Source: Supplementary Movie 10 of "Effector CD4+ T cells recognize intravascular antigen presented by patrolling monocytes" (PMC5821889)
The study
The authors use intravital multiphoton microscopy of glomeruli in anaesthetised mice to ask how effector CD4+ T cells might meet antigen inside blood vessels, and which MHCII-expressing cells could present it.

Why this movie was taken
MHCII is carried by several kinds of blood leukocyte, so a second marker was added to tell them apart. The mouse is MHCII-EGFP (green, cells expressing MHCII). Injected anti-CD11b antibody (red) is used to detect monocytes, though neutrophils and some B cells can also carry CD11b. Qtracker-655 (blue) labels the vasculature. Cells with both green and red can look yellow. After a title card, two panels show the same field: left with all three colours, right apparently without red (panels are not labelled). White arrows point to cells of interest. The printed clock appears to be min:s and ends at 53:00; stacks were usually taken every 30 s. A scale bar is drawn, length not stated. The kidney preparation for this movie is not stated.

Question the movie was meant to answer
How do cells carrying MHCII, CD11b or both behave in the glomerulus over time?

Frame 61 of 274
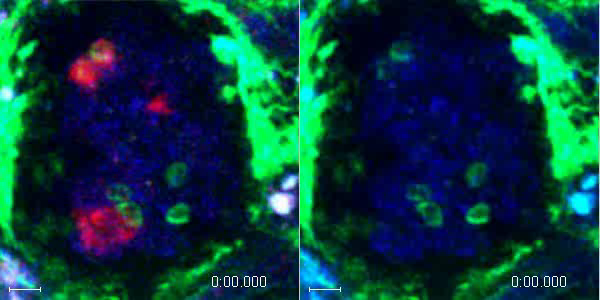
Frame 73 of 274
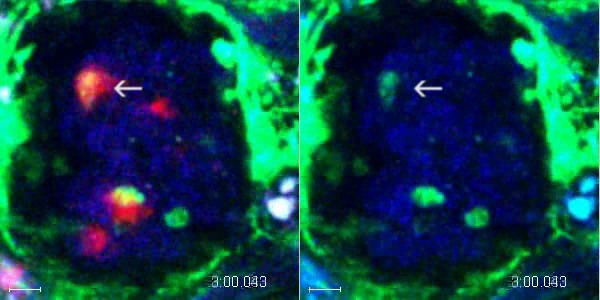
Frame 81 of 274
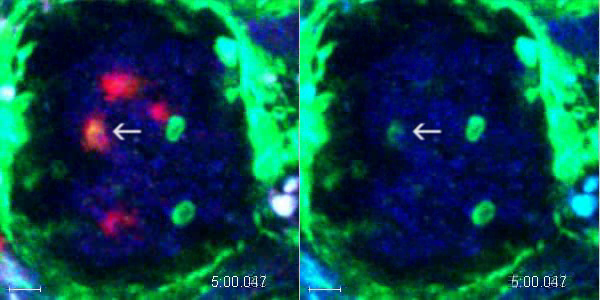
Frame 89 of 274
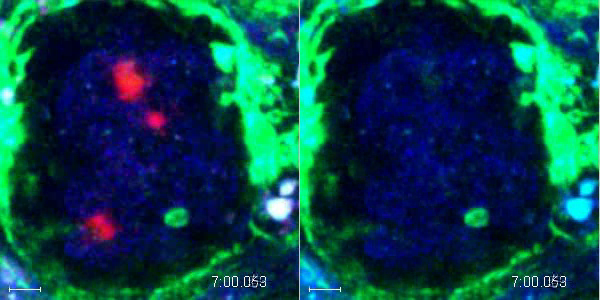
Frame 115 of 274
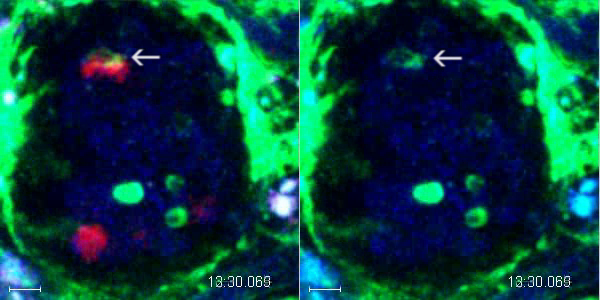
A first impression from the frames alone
MHCII+ CD11b-negative cells stop repeatedly at the same few places, sometimes with no CD11b+ cell nearby. Seen: the notes count about 19 separate fillings at each of two sites, against a median of about four elsewhere. The central site is used at 16:30, 17:30 and 18:30 without a CD11b+ neighbour, and the lower site is reached by the double row at 48:00. Inference: fixed features such as a narrow segment, a bifurcation or a patch of endothelium rich in adhesion ligand hold these cells. Contacts with CD11b+ cells could then follow from shared vessel geometry rather than attraction. If general, such hold points would set where a blood-borne T cell could meet MHCII+ cells.

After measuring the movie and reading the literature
Blood cells keep reappearing at two capillary spots
In one mouse kidney filter filmed for 53 minutes, green MHCII-carrying blood cells (probably mostly B cells) appeared 18 and 16 times at two cell-sized spots, against about one at an average spot, often with no monocyte or neutrophil beside them; whether each was a different cell, and why those spots, is not shown.

A glomerulus is a ball of capillaries in which white cells are known to pause. Do MHCII+ CD11b- cells, which the authors take to be mostly B cells, pause at the same places?

The results against come first. If every refill within 2 min is counted as the same cell, the excess is no longer significant. Neither of two other movies tested clearly repeats it: Movie 9 has a spot filled seven times that a broad regional preference explains, and Movie 5's candidate is speckle. No vessel map, flow speed or ligand stain exists for this field, so the cause cannot be tested.

What is seen: in 107 stacks, after drift correction, 18 and 16 of 138 green arrivals fell in two cell-sized discs, where an average disc received about one. The central count exceeded every random placement, whether uniform, weighted by blood signal, or by the cells' own smoothed density; the lower site did so only at the stricter threshold. The two halves of the movie agree. Montages show ring-shaped cells separated by empty stacks. At 16:30, 17:30 and 18:30 the central site fills with no CD11b+ cell beside it; this holds for 18 of 34 arrivals at the two sites. Other arrivals touch red cells, and a few may be double positive.

Is it one cell drifting in depth? A resident cell elsewhere stayed visible for 32 min. A site that had just emptied did not clearly refill sooner: 0.33 against 0.25 at the central site, 0.22 against 0.41 at the lower. Brightness varied more between fillings than in the resident cell. This rival is unlikely, not excluded.

The mechanism is inference. Ten of 18 central stays last one stack, so 'stop' means slow enough to be imaged as a round cell, and heavy traffic could contribute. That contacts follow from geometry rather than attraction is only partly supported: arrivals do not follow CD11b+ occupancy overall (r 0.07), but central occupancy is higher with a CD11b+ cell near (0.44 against 0.23), partly through bleed from the double-positive cell, and that site is often used by CD11b+ cells.

The paper counts adhesion and dwell but, in what I read, does not map position. Fig. 6c appears to show this recording flipped, with one central-site cell unremarked. In brain, a subset of capillaries stalls repeatedly; what is left as new is two repeat sites for MHCII+ cells in one glomerulus, with no report found.

Next test: fast imaging of such sites with a bright plasma label in several glomeruli.

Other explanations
1. High traffic: the sites lie on a main channel and are crossed more often. For: 10 of 18 central runs last one stack; blood signal modestly above average. Against: free-flowing cells should smear, yet rings are round (established optics, not measured), and several stays last 1-6 min. About 22%; can combine with the favoured reading.
2. One or a few cells moving in and out of the imaged depth. For: the 2-min merging test; z step 6 um. Against: no clear excess of quick return, variable brightness, resident cell steady for 32 min. About 15%.
3. Several capillaries overlapping in projection. Against: overlap would have to be far greater at two cell-sized spots; positions spread 4-6 px SD, partly set by the 14-px selection. About 8%.
4. Capture by CD11b+ cells. For: central 0.44 against 0.23. Against: lower site shows none; 18 of 34 arrivals have none near. About 5% as main cause.
5. Duplicate frames or drift: excluded.

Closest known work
Nearest, opened: PMC10495839. In mouse brain a subset of capillaries stalls repeatedly rather than at random, with neutrophil adhesion suggested. Same principle; differs in organ, in measuring red-cell stalls of whole capillaries, and in cell type. Left as new: two repeat sites for MHCII+ cells in one glomerular tuft.
PMC5821889 (opened, source): same cells, counts and dwell; no site map found.
PMC10909409 (opened by passages): glomerular monocyte and neutrophil retention unchanged after surface-layer removal; no repeat sites in those passages.
PMC10378177 (abstract only): ICAM-1 hot spots for neutrophils in inflamed gut; different vessels and outcome.
PMC13419584 (abstract only): neutrophils deform in lung capillaries; not repeat sites.
Searches in checks found no report of repeat MHCII+ or B-cell sites in the glomerulus; only open papers' titles and abstracts were searched.

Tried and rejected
First tuft mask picked up the bright rim (4,863 detections); replaced by a hand-drawn polygon. First null script gave no output; rerun lighter. Lower-right spot rejected as a repeat site: one cell for 32 min. Merging refills over 2 min removes the excess: reported as a result against. Blue/green ratio too noisy to identify cells. Movie 5's top disc rejected as speckle. That sites follow CD11b+ paths overall: not supported (r 0.07), though the central site is in the 81st percentile of CD11b+ occupancy.

